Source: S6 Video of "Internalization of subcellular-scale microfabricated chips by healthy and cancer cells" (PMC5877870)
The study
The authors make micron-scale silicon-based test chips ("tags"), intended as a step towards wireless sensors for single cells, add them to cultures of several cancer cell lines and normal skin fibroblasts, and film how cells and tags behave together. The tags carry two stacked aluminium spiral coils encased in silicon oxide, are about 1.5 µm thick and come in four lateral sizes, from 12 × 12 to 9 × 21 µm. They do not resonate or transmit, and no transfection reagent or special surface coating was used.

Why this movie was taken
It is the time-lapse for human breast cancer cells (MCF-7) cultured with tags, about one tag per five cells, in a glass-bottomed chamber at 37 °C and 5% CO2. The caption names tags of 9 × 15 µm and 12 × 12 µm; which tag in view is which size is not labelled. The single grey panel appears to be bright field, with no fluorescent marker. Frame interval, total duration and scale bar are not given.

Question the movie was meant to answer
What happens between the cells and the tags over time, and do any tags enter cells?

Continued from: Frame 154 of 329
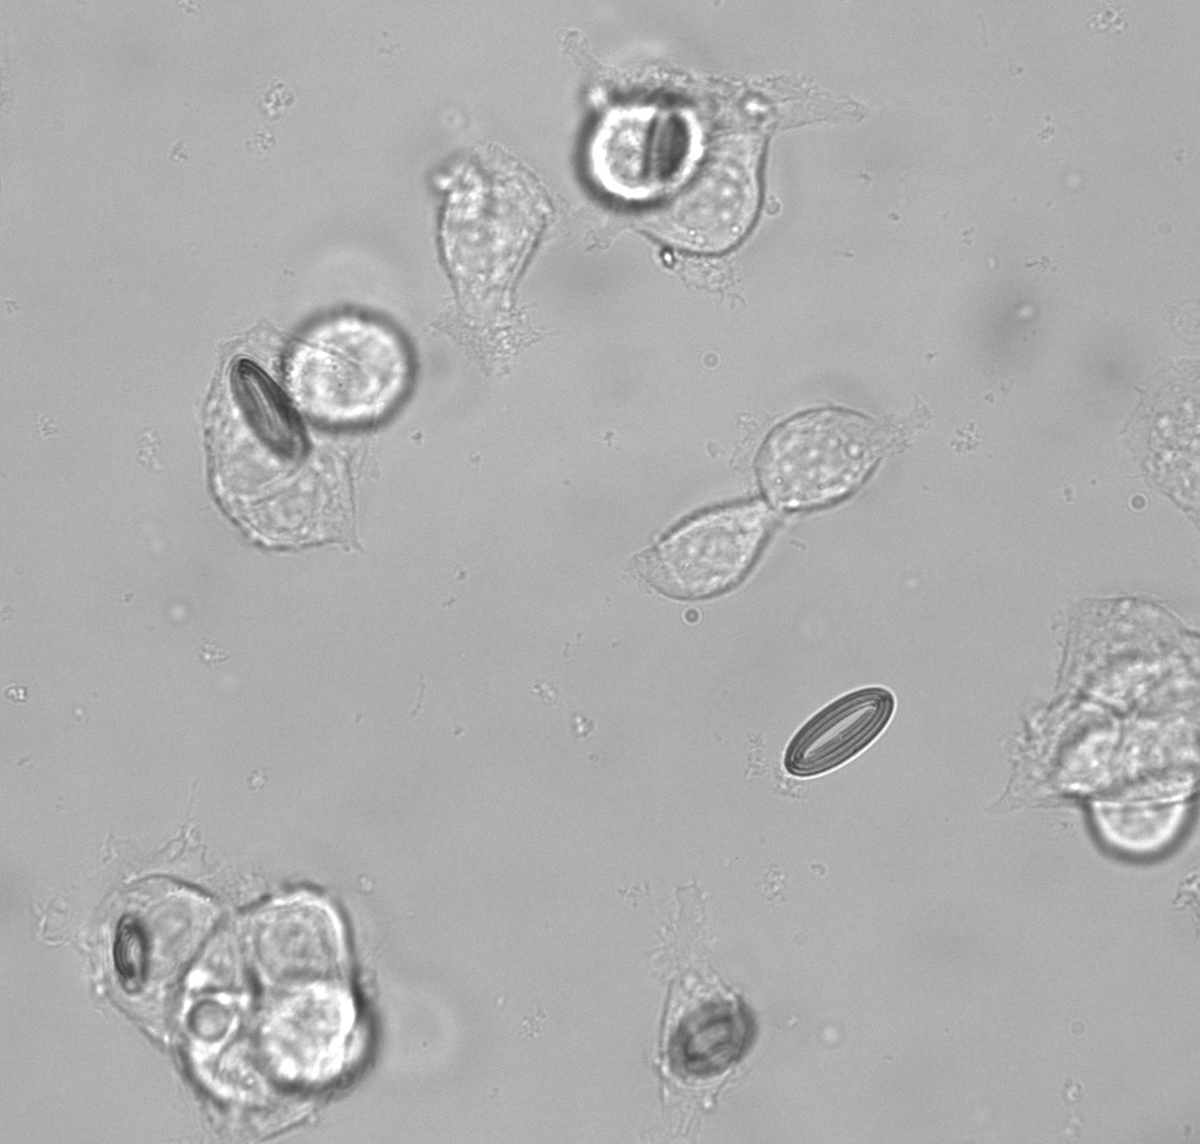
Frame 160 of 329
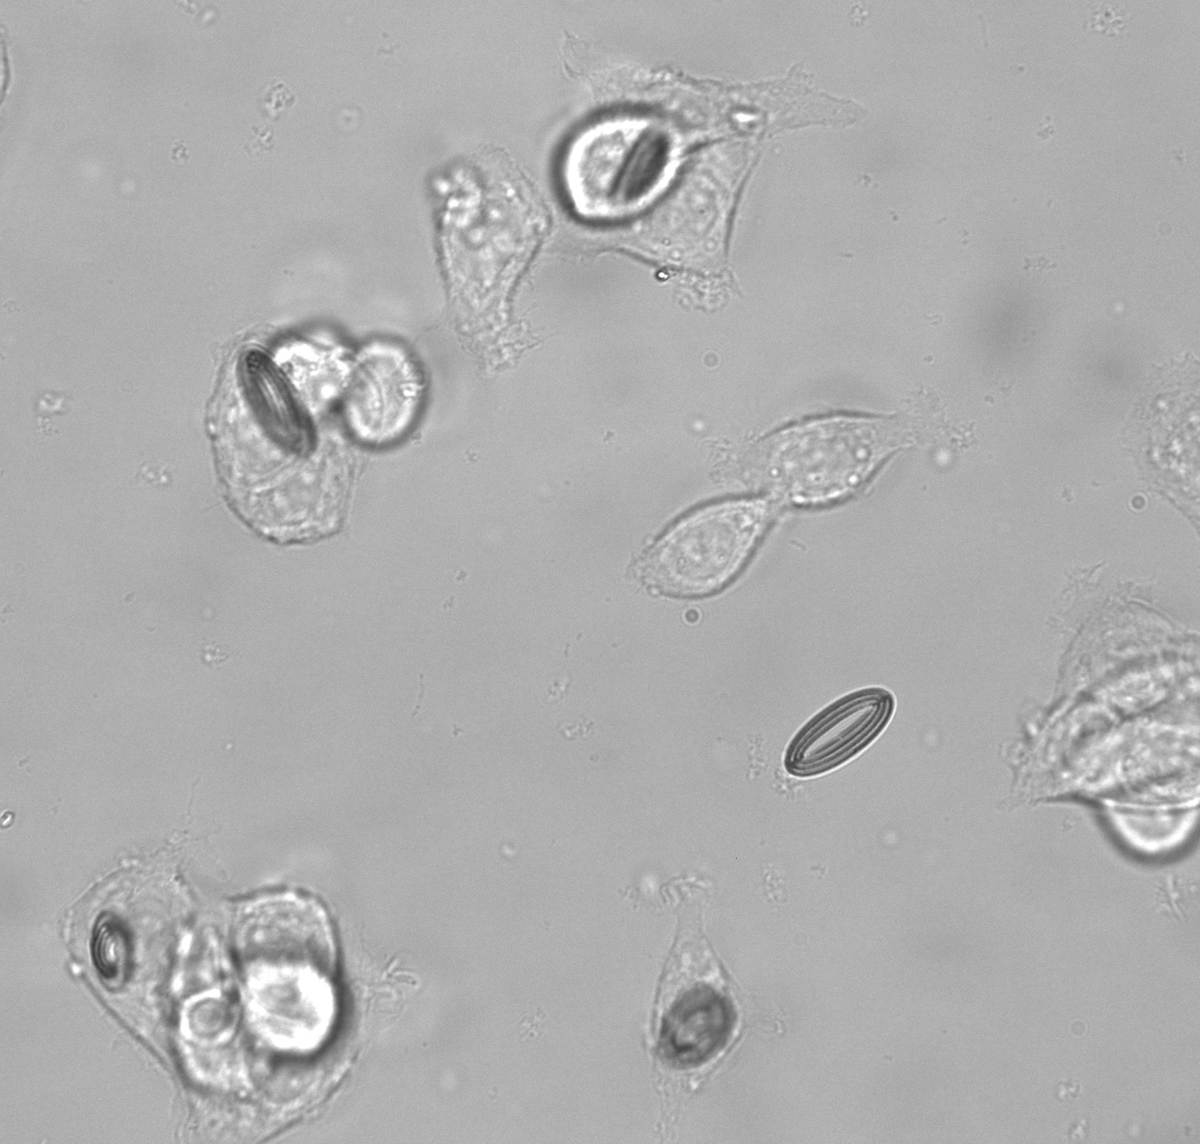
The rounded cell of the left group has divided, confirming that its rounding was mitotic. It elongated and notched within one frame, and by the next a deep furrow separated two bright daughters, as expected when a RhoA-driven actomyosin ring constricts after anaphase. The daughters stay round and touching; a midbody bridge may still link them. The tag hardly moved through cleavage and stayed over the spread cell beside them, so the dividing cell neither carried nor inherited it.

In the lower island, the tag-bearing cell flattened and pushed a lamella outward. Its tag moved outward with the cell body and turned slightly face-on, remaining behind the margin, again favouring uptake.

The small lower-right cell drew into a spindle as its tag shifted from protruding at one side to lying over the cell body. Cell margin now appears around the tag, making uptake more plausible than before, though the cell could simply lie beneath it.

The upper right rounded cell became oval and its tag tilted with it, indicating firm coupling. Its partner reached a process toward the free-crawling cell that lies between this group and the left group. The untouched tag stayed still.

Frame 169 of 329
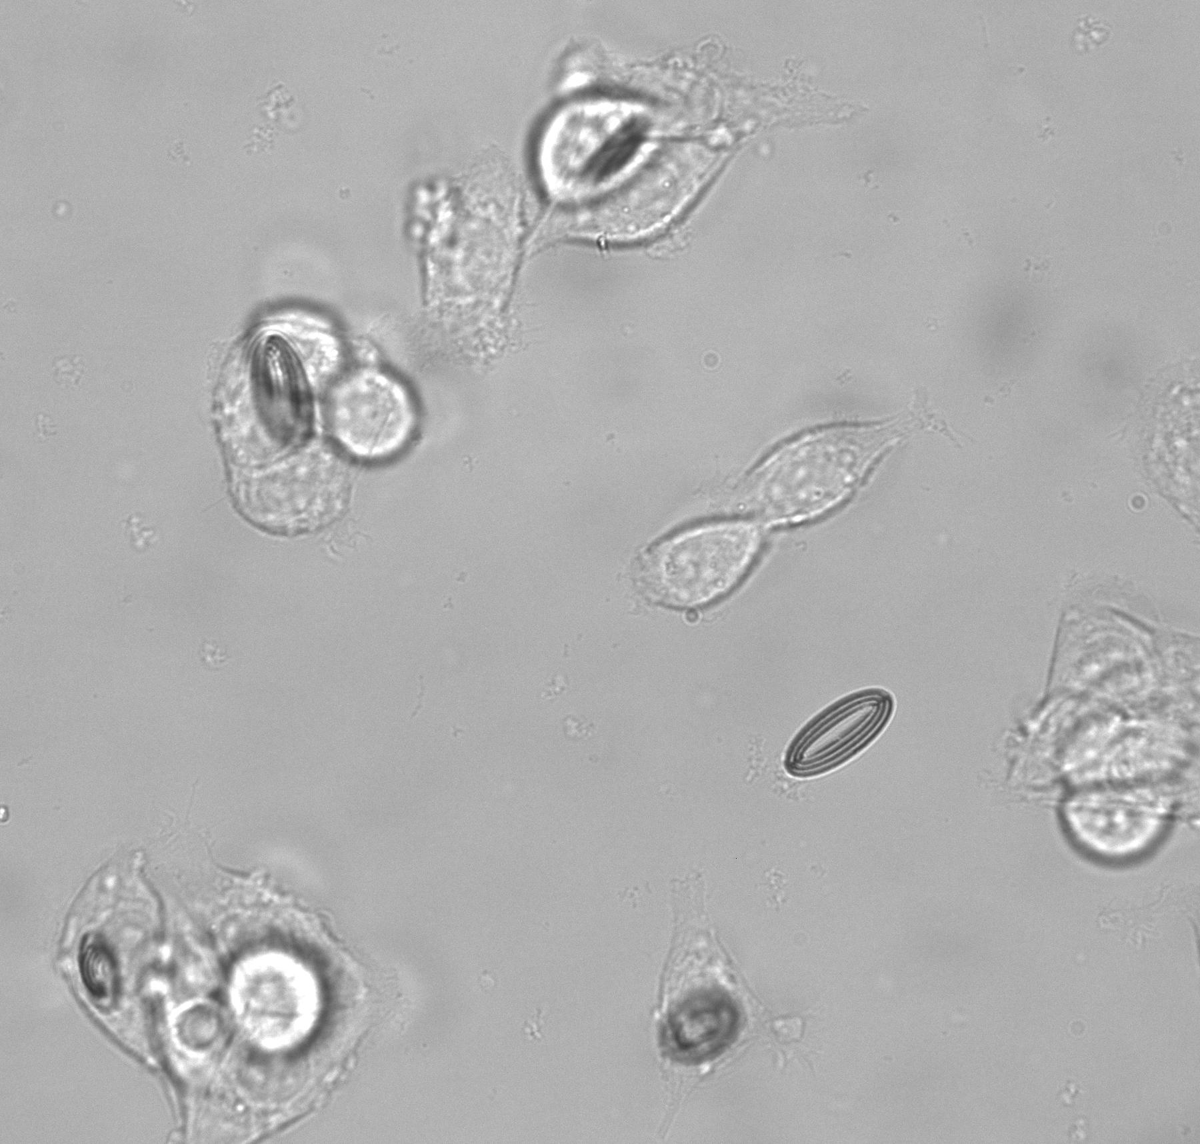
The newly divided daughters stay round and keep touching through this interval, so adhesion and respreading lag behind cleavage. The daughter nearer the tag shifts over its upper end while the tag turns steadily steeper, still largely over the spread cell beside it. The daughter's new overlap raises the question of whether the tag is squeezed between these cells, although inheritance remains unsupported.

The upper right group has joined the free-crawling cell to its left: the partner's process became a firm contact, to which the tag-bearing cell's lower end is now drawn out. On the far side the partner lost its spread corner within about two frames, leaving a smooth, curved margin, as if adhesions there failed under actomyosin tension. The tag-bearing cell moves toward the new contact and carries its tag along, confirming firm coupling but not enclosure.

In the lower island, a domed cell flattens and fans out a lamella while the tag-bearing cell narrows. Its tag rolls toward edge-on but keeps a cell margin outside it, again favouring uptake. The small lower-right cell extends a branched side process while its tag stays over the body, no longer swinging outward; this modestly strengthens the case for uptake. The untouched tag stays still.

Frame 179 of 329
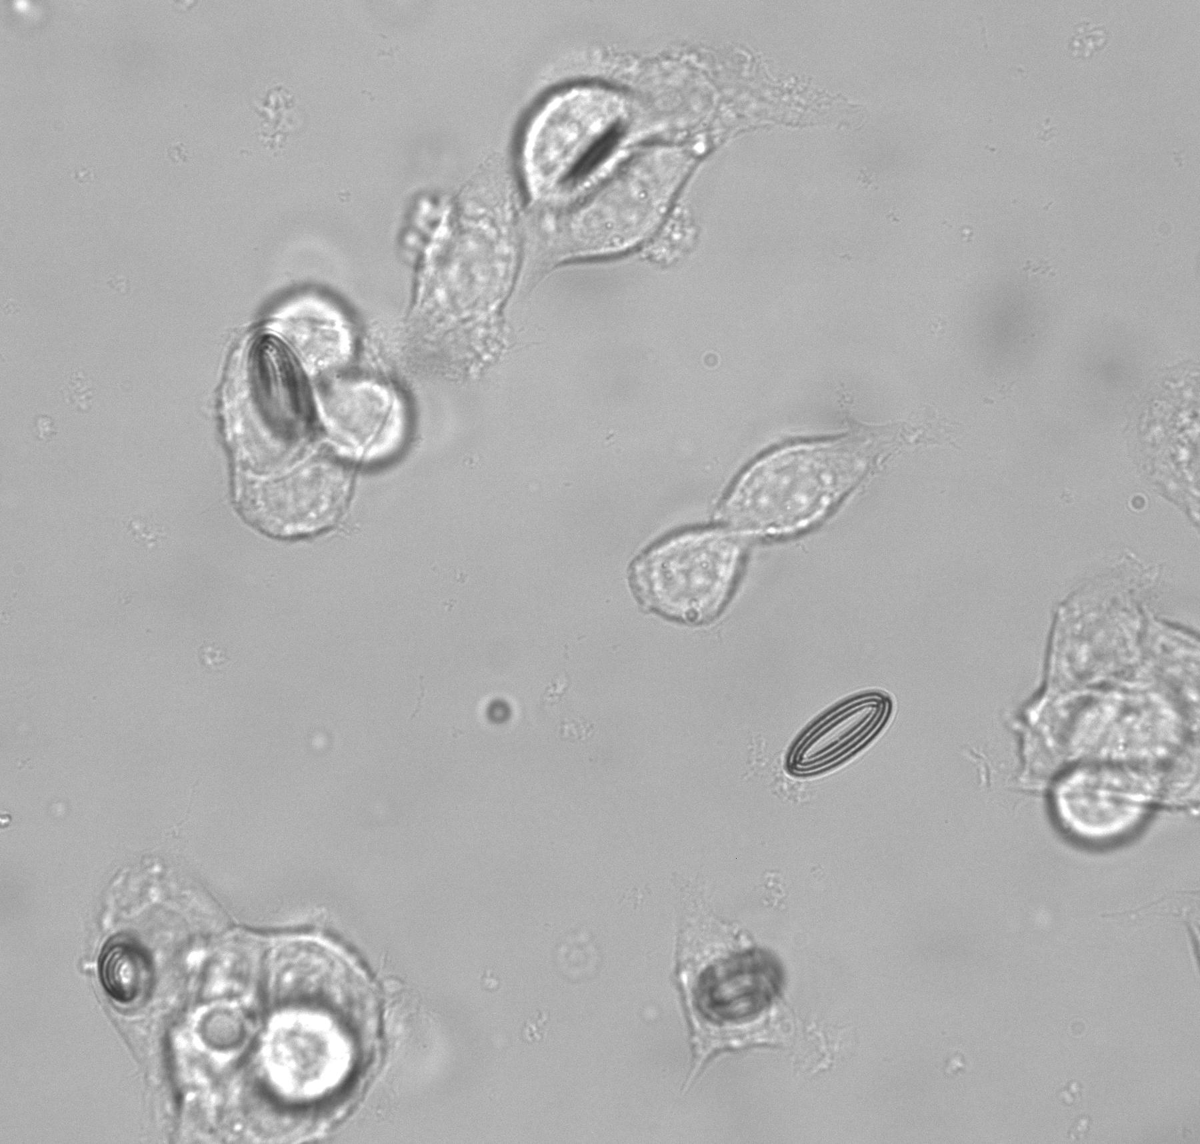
The lower island reorganised abruptly: within about two frames the fanned-out lamella around the domed cell was lost, leaving a smooth, thick, convex margin, as expected when adhesions fail under actomyosin tension. The tag-bearing cell spread upward as its taut outline relaxed, and its tag turned more face-on. Tag and cell margin now nearly coincide, with a small protrusion just outside, so uptake remains likely but enclosure is less clear here.

The small lower-right cell shortened, its branched side process became a ruffled corner and it drew out a sharp corner at its lower pole, while its tag moved from the lower body to the opposite side. One end again overhangs the margin, so surface attachment now fits better than uptake.

The upper daughter of the left group moved mostly clear of the tag, which stayed over the spread cell, weakening the squeezed-between idea. Both daughters remain round. The crawling cell between the groups pushes its ruffled front toward them. The upper right tag tipped edge-on as its rounded cell became less refractile, probably flattening. The untouched tag stayed still.

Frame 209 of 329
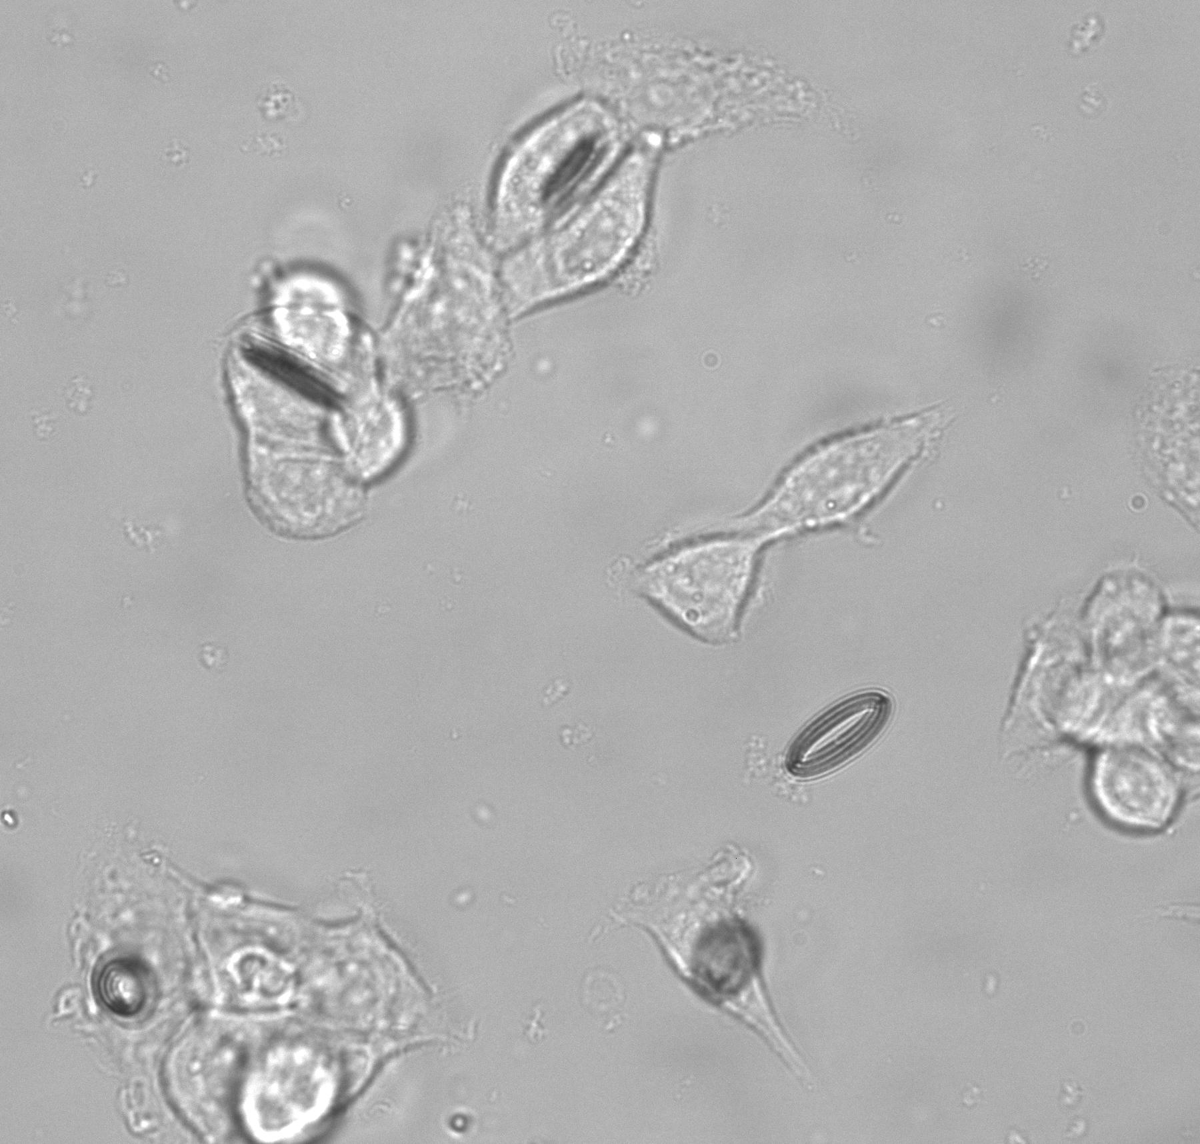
The two tag-bearing groups have become one chain: the crawling cell between them, already joined to the upper right group, reached the left group with its ruffled front. In the left group the lower daughter is resuming spreading, as expected when substrate adhesions rebuild after mitosis: it became less refractile and more angular, while its sister remains bright and round. The tag reversed its earlier turning, swinging some 40° to a shallower, edge-on position across the spread cell. The daughter's reshaping may have pushed it, or a neighbour's cortex may have turned it.

The small lower-right cell polarised into a ruffled lamella and a long tail. Its tag first overhung one side markedly, then returned over the body, so surface attachment still fits better than uptake.

In the lower island, the tag-bearing cell spread a ruffled lamella beyond its tag, which stayed behind the margin; this restores the case for uptake lost when the two edges coincided. Neighbours also re-extended lamellae.

The upper right tag-bearing cell flattened, then contracted and elongated beside its partner, keeping its tag inside its outline, which favours firm coupling or enclosure. The right-edge cluster drew into rounder lobes, and the untouched tag kept its place.

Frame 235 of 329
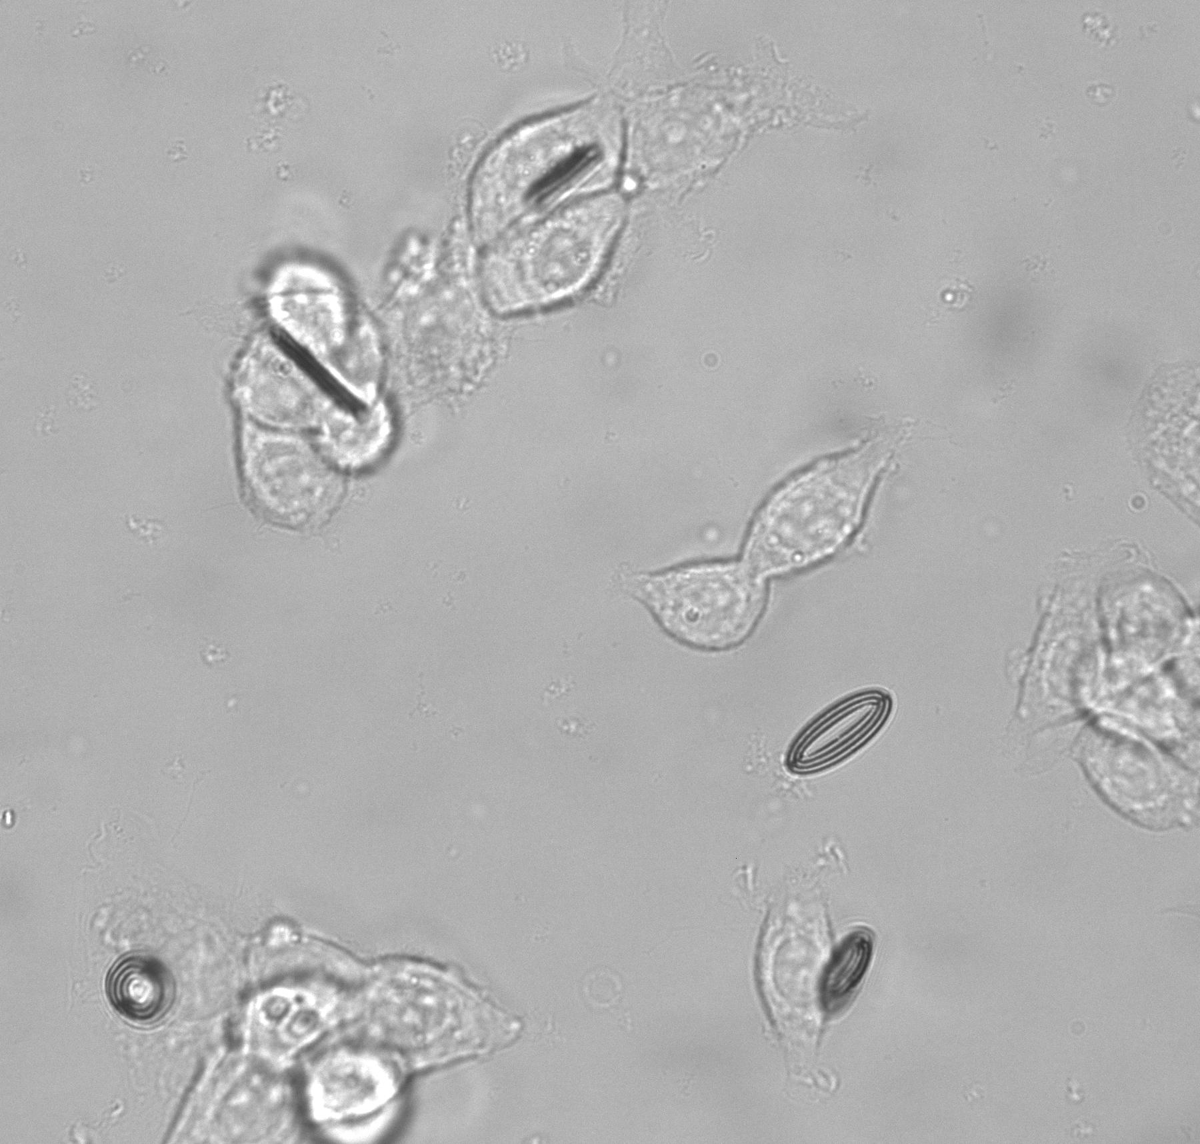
The small lower-right cell gives the clearest evidence yet that it holds its tag from outside. Around the middle of the interval it drew in its long tail, flattened and spread into a spindle with ruffles at both poles, while its tag slid off the body to one flank. The tag now projects well beyond the margin and the nucleus is visible beside it, so the earlier overlap was probably surface attachment.

The upper right tag-bearing cell broadened and its clefts closed into straight, shared borders with both neighbours, as expected when cadherin junctions extend. Its tag turned slightly but stayed clear of those borders, favouring uptake over sandwiching.

In the left group, the tag swung steeper again and now spans several cell outlines, its upper end at the round upper daughter and its lower end over the lower daughter, which has rounded again. No single cell can be said to hold it.

In the lower island, the neighbours contracted while the tag-bearing cell thinned until its edge is hard to trace, making enclosure less certain. A neighbour's vacuole ring became two round vacuoles. The untouched tag stayed still.

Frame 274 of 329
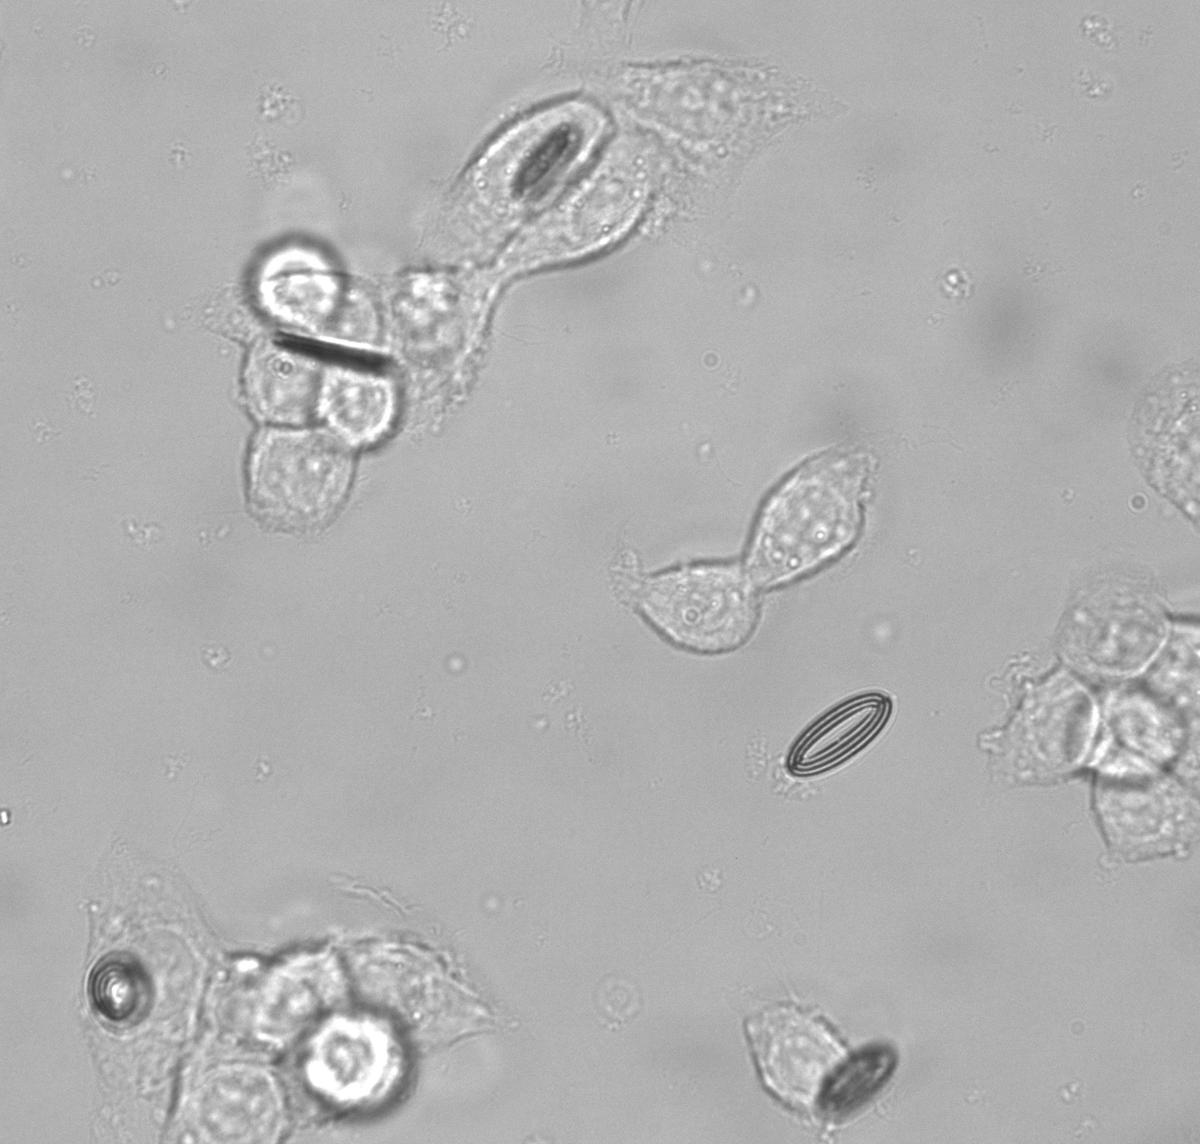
The small lower-right cell lost its spread shape abruptly and pulled its tag along, confirming a strong external attachment. Within two or three frames its spindle shortened to a rounded body near the former lower pole, leaving retraction fibres behind, as if upper adhesions failed under actomyosin tension. The tag swung edge-on, projecting outward, then tipped more face-on with only its inner end overlapping the respreading cell: adhesion, not engulfment.

In the lower island, the tag-bearing cell spread into a tall, thin sheet. Its margin is traceable again, with the tag inside beside the nucleus, restoring the case for uptake. The neighbour's two vacuoles are no longer distinct.

The upper right cell narrowed while its tag turned steeper and more face-on within a clear margin, favouring uptake or firm cortical coupling. Its partner drew out toward the crawling cell that bridges to the left group, and a smooth concave edge running across their contact suggests shared tension.

The left group's tag swung nearly level, then slightly back, lying between the round upper daughter's side and the lower daughter; wedging or surface attachment now fits better than uptake. The untouched tag stayed still.

